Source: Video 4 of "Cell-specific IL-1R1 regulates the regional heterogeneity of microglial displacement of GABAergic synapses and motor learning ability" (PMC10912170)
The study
The authors examine contacts between microglia and neuronal cell bodies in adult mouse cortex, and test what the cytokine IL-1β and its receptor IL-1R1 do in this, using imaging, drugs, knockout mice, recordings and behaviour.

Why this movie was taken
It belongs to a pair (Videos S3 and S4) of live confocal recordings of primary mouse microglia co-cultured with primary cortical neurons, with or without IL-1Ra (500 ng/ml), an antagonist that blocks IL-1R1. From the file order this is probably the IL-1Ra recording, but the caption does not say so. Microglia come from newborn CX3CR1-GFP/+ mice and express GFP (green); neurons come from C57BL/6J embryos and carry no fluorescent label. Single panel, green over a grey, transmitted-light-type image. The white asterisk is not explained; it probably marks the neuron being followed. Frame interval, duration and scale are not given, and many frames are repeats.

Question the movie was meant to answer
How do microglia move, if at all, relative to neuronal cell bodies under this condition?

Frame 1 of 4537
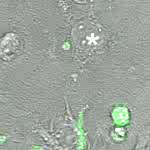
This is a two-cell system: cortical neurons, visible only by the way they refract light, share a dish with newborn-derived microglia expressing GFP from the CX3CR1 locus. In the brain, microglia use actin-driven processes to survey their surroundings and touch neuronal cell bodies, where many inhibitory synapses sit. IL-1β acting on IL-1R1 is one inflammatory signal that could change how they move or how long they stay. If this is the IL-1Ra recording, the receptor is blocked, and the question is whether microglia still approach, contact or leave a soma.

At the start, the marked neuron has a broad, flattened soma with a smooth, probably nuclear area and granular cytoplasm around it, and no whole microglial cell lies against it. A small, compact GFP-positive body sits at its edge; it could be a process tip, a shed fragment or debris, so it is not yet evidence of contact. The two nearest large microglia have their closest edges about one soma-width away. One is elongated, its narrow end pointing roughly toward the neuron, a shape that fits a polarised, possibly migrating cell. Another is rounded and bright, without visible processes, beside a dimmer rounded body, suggesting weak adhesion, an amoeboid state or poor health. A single frame cannot show direction of movement.

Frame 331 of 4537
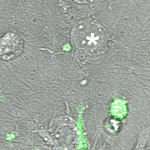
The rounded microglia is migrating rather than sitting inert. Its body advances by about a third of its own diameter, roughly toward the marked neuron, and lengthens slightly along that path. By the end, a faint GFP-positive protrusion reaches out from its front. This front-rear polarity fits actin-driven protrusion ahead with contraction behind, and it weakens my earlier suggestion of poor health. The refractile body at its rear keeps pace, so it is probably adhering and being towed. It carries a weak GFP signal of its own, separated from the microglia by a dark gap, so it may be a dying microglia, a microglial fragment, or unlabelled material wrapped in thin microglial membrane.

The elongated microglia stays in place, with a dim, slightly spread tip but no sustained advance. A smaller GFP-positive piece, either a process tip or a fragment, edges inward on the far side of the field. The compact GFP-positive body beside the neuron stays where it was, with no visible link to a microglia. A thin unlabelled process, possibly a neurite, comes into view next to it.

The neuron itself barely changes, and no microglial cell body has reached it. If IL-1R1 is blocked here, motility at least persists.

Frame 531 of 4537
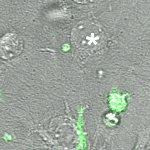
The rounded microglia keeps crawling toward the marked neuron and is now extending more than one protrusion. Its body advances by roughly another third of its diameter, the faint GFP-positive front broadens and persists, and a second, brighter projection grows from its shoulder, so the cell outline becomes more angular. This fits continued actin-driven protrusion with the cell body pulled along behind. The attached refractile body still follows, which supports towing. A gap of about one cell diameter remains between the microglia's front and the soma, and the direction of travel alone cannot show that the neuron is attracting it.

The elongated microglia stays anchored with its tip in place, though its shaft looks slimmer. The small GFP-positive piece at the far side moves inward a little, then retreats past its starting point, so the earlier inward motion was not a sustained advance; such reversal would suit a probing process.

The neuron and the compact GFP-positive body beside it hold steady, while the nearby neurite-like strand no longer appears to reach that body.

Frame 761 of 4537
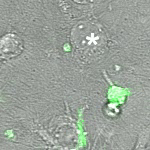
The rounded microglia switches from mainly moving its body to extending a thin probing process toward the marked neuron. The cell first advances by roughly another third of its diameter, and the broad front protrusion is absorbed into the rounded outline. The body then slows while a straight process grows quickly from its front corner to most of a cell diameter in length. A second, GFP-filled projection is sustained at its shoulder, making the cell angular. The thin process carries little GFP, as expected if a slender, probably actin-supported extension holds too little cytoplasm to fluoresce strongly; an unlabelled fibre coming into focus is less likely because the process lengthens from the cell. Its tip stops short of the soma, so contact has not occurred, though the gap has narrowed.

A small granule that has wandered from below the soma crosses the gap between microglia and neuron as the process forms, less than a cell diameter from its tip. The probe could therefore be responding to the neuron, to the granule, or to neither.

The refractile body still follows. The elongated microglia stays anchored. The strand beside the compact GFP-positive body shortens and almost vanishes, so my reading of it as a neurite is weaker.

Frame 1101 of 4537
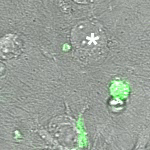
The rounded microglia ends its probe without touching the marked neuron. Its thin process swings away from the soma, shortens and is nearly gone before the body moves appreciably; the shoulder projection is also drawn in, leaving a rounder cell with only a small cap at its front. This order suggests the process was exploratory and did not anchor and pull the cell forward. Actin disassembly and cortical contraction probably drive the withdrawal. The travelling granule continues past the cell and leaves the field uncaptured; the probe swings toward the granule's side but never reaches it, so a link between them is only a guess. Late in the interval the body advances by about a quarter of its diameter, with the refractile body still attached. Its path now leads somewhat to the side of the soma, so directed attraction looks less certain.

The elongated microglia withdraws its GFP-filled tip while its shaft holds, so it is not wholly static. The small GFP-positive piece on the far side now makes a sustained inward shift, unlike its earlier reversal, but crawling and passive drift both remain possible. The neuron and its compact GFP-positive neighbour barely change.

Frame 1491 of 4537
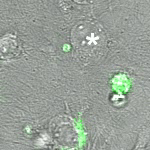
The rounded microglia keeps crawling, but its path now leads past the marked neuron's side. Its body advances by about another quarter of its diameter in slow steps, with the refractile body still attached. Its front broadens, forms short spikes, then rounds up again, and no long process reaches toward the soma. Brief actin-driven ruffling probably moves the cell without a new probe, which further weakens directed attraction to this neuron.

The elongated microglia bends its upper shaft toward the neighbouring unlabelled cell, and more GFP appears along that cell's lower margin. It may be wrapping part of that soma, although overlap in projection cannot prove contact and the cell's identity is uncertain. Its interaction may therefore be with this neighbour, not the marked neuron.

The small GFP-positive piece continues toward the same unlabelled cell while changing shape, which favours active movement over drift. The marked neuron and its compact GFP-positive neighbour hold steady.

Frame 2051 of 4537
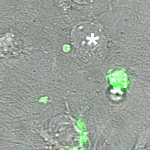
The rounded microglia repolarises, turning its front back somewhat toward the marked neuron. It barely moves at first, then pushes out a GFP-filled corner on its soma-facing side. The corner persists while the body advances about a quarter of its diameter, now slanting toward the soma. Protrusion before advance fits an actin-driven leading edge, and this reorientation weakens my reading that the cell was simply passing by. The gap stays open, and random turning remains possible. The rear lengthens beside the refractile body, which is still towed.

The small GFP-positive piece travels several times its own length, changing shape as it goes, and passes the unlabelled cell without touching it; I was wrong to treat that cell as its destination. With no visible link to a parent, it is probably a small motile cell or fragment, though a process tip from outside the focal plane is possible.

The elongated microglia draws in its upper tip and its shaft becomes beaded, while GFP remains along its neighbour's lower margin. The marked neuron and its compact GFP-positive neighbour are unchanged.

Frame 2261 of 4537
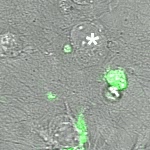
The rounded microglia slows its crawling and shifts to probing with fine protrusions on its soma-facing side. Its body advances by only about a tenth of its diameter, while its corner loosens late in the interval into two faint GFP-positive spikes, one pointing toward the marked neuron's lower margin and the other past it. Splayed, thin spikes suggest actin-based filopodia or a ruffling edge sampling several directions, so the repolarised front persists without committing to the soma. Neither spike reaches it.

The refractile body swings around the microglia's rear without separating, which strengthens the case for a flexible adhesion rather than chance overlap.

The elongated microglia refills its upper tip early and keeps it extended, so the earlier withdrawal and beading were reversible remodelling, not steady retraction. The small GFP-positive piece advances by about its own length with a ragged outline, then pauses, consistent with intermittent motility. The marked neuron is essentially unchanged, and the compact GFP-positive body stays beside it. If IL-1R1 is blocked here, protrusive activity persists.

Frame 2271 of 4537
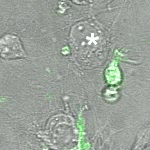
The rounded microglia now has one dominant leading process instead of splayed spikes, and has become teardrop-shaped. Its body lies about a quarter of its diameter further on, while a GFP-filled neck ending in a frayed tip extends along the marked neuron's flank. This is its closest approach so far. It fits polarised actin assembly at the front with contraction behind, but the process runs beside the soma rather than straight at it, and a thin gap seems to remain at the tip. The tip also lies near an unlabelled fibre, possibly a neurite it is following. The refractile body is still attached.

The whole scene changes in one step at the exact midpoint of the file, and the companion recording breaks at its own midpoint too, where one microglia has rounded up and another has spread. This is therefore probably a join between two recordings of the same field, perhaps before and after a change of medium or drug, and not a chance refocus; what was done is not stated. Unseen time was probably lost, so the extension's speed and any brief contact cannot be judged, and the new shape cannot be credited to the blocker.

The elongated microglia's shaft is about 40% narrower and the GFP along its neighbour's lower margin is nearly gone, while the small GFP-positive piece almost disappears. Withdrawal during the gap and a different focal plane could each explain this. The marked neuron's clearer outline does not show that it grew or reacted.

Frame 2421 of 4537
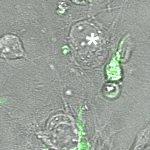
The rounded microglia consolidates its frayed front into one long process and pulls its body up behind it, now almost alongside the marked neuron. The splayed tip first regroups, then lengthens quickly into a slender GFP-containing process along the soma's flank, angled slightly away from it. The process persists while its base fills with GFP-bearing cytoplasm and the body advances about a quarter of its diameter. Unlike the earlier withdrawn probe, this one is followed by the body, as expected of an actin-driven leading process with contraction behind, though its tip adhesion is not visible.

The unlabelled line at the tip swings round with the process and becomes a curved loop, so I now doubt it was a neurite being followed; it is more likely the edge of a thin microglial sheet, though a fibre being dragged is possible.

The microglia's side now lies very close to the soma's lower flank, but membrane contact is unresolved. The neuron shows no response, and the refractile body is still towed. The elongated microglia's upper shaft thins while staying extended.

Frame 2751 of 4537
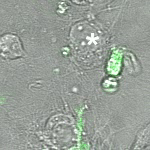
The rounded microglia brings its body up along the marked neuron's flank while its leading process turns away from the soma. The process first lengthens and bows outward, then swings through more than a right angle and ends folded back beside the cell as a shorter, pleated veil with very little GFP. That sweep suggests a thin actin-supported lamella or ruffle largely free of the dish, and it supports the sheet reading of the curved loop. I therefore doubt that this process anchored and pulled the body, as I implied last time.

GFP-filled cytoplasm instead broadens the neck into a blunt column, and the rear follows by about a third of the cell's width, mostly late, with the refractile body rotating but still attached. The column's side lies almost against the soma, but contact remains unresolved and the neuron is unchanged.

The elongated microglia's upper tip refills and spreads toward a small granule. A faint GFP-positive speck reappears below the neuron and shifts slightly; it may be the earlier motile piece.

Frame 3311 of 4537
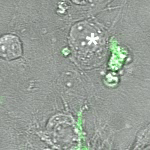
The microglia replaces its folded-back veil with a new leading process along the marked neuron's flank. The veil first curls into a ring and is then drawn into the cell's outer side, where GFP-bearing cytoplasm bulges out. As it collapses, a faint tip emerges at the soma-facing corner, lengthens and fills with GFP. Competition between fronts could explain this switch: in neutrophils, protrusion raises membrane tension, which suppresses secondary fronts (PMC4900667). The tip now lies at the soma's edge, the closest approach yet, but membrane contact remains unresolved and the neuron is unchanged. The rear moves forward by about a third of the cell's width, with the refractile body still attached.

An unlabelled granule moves over about one microglial length to the junction between microglia and refractile body, then pauses there. Capture on a thin, GFP-poor membrane is possible, but no strand links the two beforehand, and an earlier granule crossed the field with no microglia holding it, so drift or independent movement would do as well.

The faintly GFP-positive speck below the neuron shifts further, and a thin rounded outline appears around it, perhaps a flat lamella, so this may be a spread motile cell or fragment. The elongated microglia's upper tip retracts slightly.

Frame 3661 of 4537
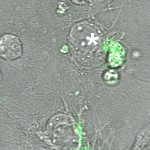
The microglia now reaches the marked neuron. Its leading tip stops extending along the flank and widens into a GFP-filled lobe that turns inward and overlaps the soma's edge. The lobe grows slowly and persists, unlike the earlier withdrawn probes, and looks thin, as expected of an actin-supported lamella sliding over or under the soma. This is the best evidence for contact so far, though overlap cannot prove membrane adhesion. The soma's outline does not visibly change. If IL-1R1 is blocked here, approach to a soma is not abolished.

Behind the lobe, the outer bulge is absorbed and the body rounds up, while the rear and attached refractile body creep forward. A faint, GFP-poor spike also grows away from the soma, so probing is not confined to the neuron. The granule by the rear junction edges up between microglia and neuron, vanishes, and a matching granule then emerges on the microglia's outer side and moves away. It probably passed under or over the cell, or was carried across, so this is not uptake and my suggestion that the microglia might have captured it is weaker.

The GFP-positive speck below becomes elongated and moves away from the marked neuron as its rounded outline fades, consistent with a motile cell or fragment drawing in a flat lamella. The elongated microglia's upper tip retracts further.

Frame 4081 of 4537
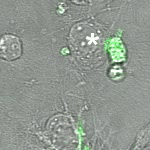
The microglia keeps its hold at the marked neuron's edge while drawing the rest of its body forward. The thin lobe stays over the soma margin, but its inner edge recedes slightly and its base becomes part of a broader, more column-like body. The rear advances by about a quarter of the cell's width, mostly later in the interval, towing the refractile body and swinging slightly away from the lower soma. Rear contraction toward a persistent front could explain this, though whether the lobe adheres to the neuron remains unresolved.

The spike pointing away from the soma persists and fills with GFP into a ragged tuft, so the microglia now supports two fronts. It is moving along the neuron as much as settling on it. The soma shows no clear response.

The small motile piece below reverses and approaches the neuron, so its earlier departure was not sustained; its late fading could reflect flattening or focus loss. The elongated microglia's upper tip thins and retracts a little.

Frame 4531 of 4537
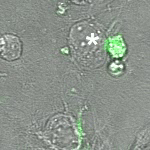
The microglia keeps its lobe on the marked neuron's edge and gathers itself into a compact body there. Its outward tuft first tapers into a cone, then sinks into the cell outline, while the rear rises by about a quarter of the cell's width with the refractile body in tow. The cell therefore shortens more than it travels, as expected of actomyosin contraction with little net protrusion. The lobe outlasts the competing front, which favours some adhesion to the soma or the dish beneath it, though the soma shows no clear response.

A pair of fine GFP-poor lines then lengthens from the soma-facing front corner, probably the edges of a new thin veil like the earlier one, though neurites are possible. Probing thus seems to continue.

The small motile piece regains signal and drifts away from the neuron again, so it wanders rather than homes. The elongated microglia's upper tip refills.

If IL-1R1 is blocked here, a microglia can still crawl to a soma and stay until near the recording's end; any change in speed or dwell time needs the companion movie.

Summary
Microglia crawl by extending actin-rich fronts and pulling the cell body after them; the neuron is comparatively still. The rounded CX3CR1-GFP microglia begins about two soma-widths from the marked neuron, centre to centre, and ends just over three of its own diameters from its start, towing a weakly GFP-positive refractile body. It advances in steps (frames 1-761), withdraws a long probe without touching (by 1101), drifts toward the neuron's side, then repolarises toward it (by 2051). At the file's midpoint (2261-2271) the scene jumps; the companion recording jumps at its own midpoint, so each is probably two recordings joined. The cell then travels along the soma's flank, exchanging a veil-like front for a new GFP-filled one (2421-3311). By 3661 a thin lobe overlaps the soma edge; it persists while a competing front is withdrawn and the body rounds up beside the soma (4081-4531). Actin assembly and actomyosin contraction are inferred, since neither was labelled. A second, elongated microglia remains beside another unlabelled cell. Its GFP signal falls by about 40% after the join while the rounded cell's does not, so it probably thins or leaves the focal plane instead of bleaching. A small GFP-positive piece wanders. The marked neuron shows no clear response.

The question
Partly answered. In this recording one microglia moves a long way, approaches the marked soma indirectly, and settles against its edge: compare frames 1, 1101, 2261, 3311 and 4531, with the first overlap by 3661. It covers about 1.7 diameters before the join and 1.3 after it, so it crawls in both halves. A second microglia remains beside another probable soma, so behaviour differs between cells. In the companion recording two microglia change shape but barely travel within either half, and neither reaches the marked soma. That contrast is one field against one, with different starting shapes, and neither the condition of each file nor what was done at the join is stated. If this is the IL-1Ra recording, blocking IL-1R1 does not abolish crawling, probing or arrival at a soma, unless the blocker was present for only part of it. The movie cannot show whether the blocker changes speed, contact frequency or dwell time, because it has no time scale or replication. Membrane contact is unresolved, directed attraction unproven, and recording ends before departure could be seen.

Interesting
The microglia replaces one front with another: its GFP-poor veil folds back and collapses (2751-3311) as a soma-side tip grows. Fronts may compete; in neutrophils, membrane tension raised by one protrusion suppresses others (PMC4900667). I am confident of the switch, less so of the mechanism. Lifeact and a membrane-tension probe, with Arp2/3 inhibition, would test it.

The refractile body stays attached throughout, even while swinging round the rear, and has its own weak GFP signal. It may be a dying microglia, a fragment, or material wrapped in microglial membrane. Towing is well supported; identity and uptake are not. Annexin V, a viability dye and pHrodo labelling would help, as would blocking phosphatidylserine recognition.

Small granules travel independently of any visible hold. One crosses ahead of the microglia and leaves the field (1-1074); another pauses beside it, vanishes, and a matching one emerges on the far side (3140-3750). They are probably not engulfed, but whether they drift, crawl or are handed across the cell surface is open. Tracking inert beads in the same dish would separate drift from transport.

The compact GFP-positive body stays beside the marked neuron from 1 to 4531. It could be a microglial fragment stuck to the soma or a process whose parent is out of focus. Its persistence is clear; its origin is a guess. Z-stacks with a membrane dye and neuronal label, then electron microscopy, would decide.

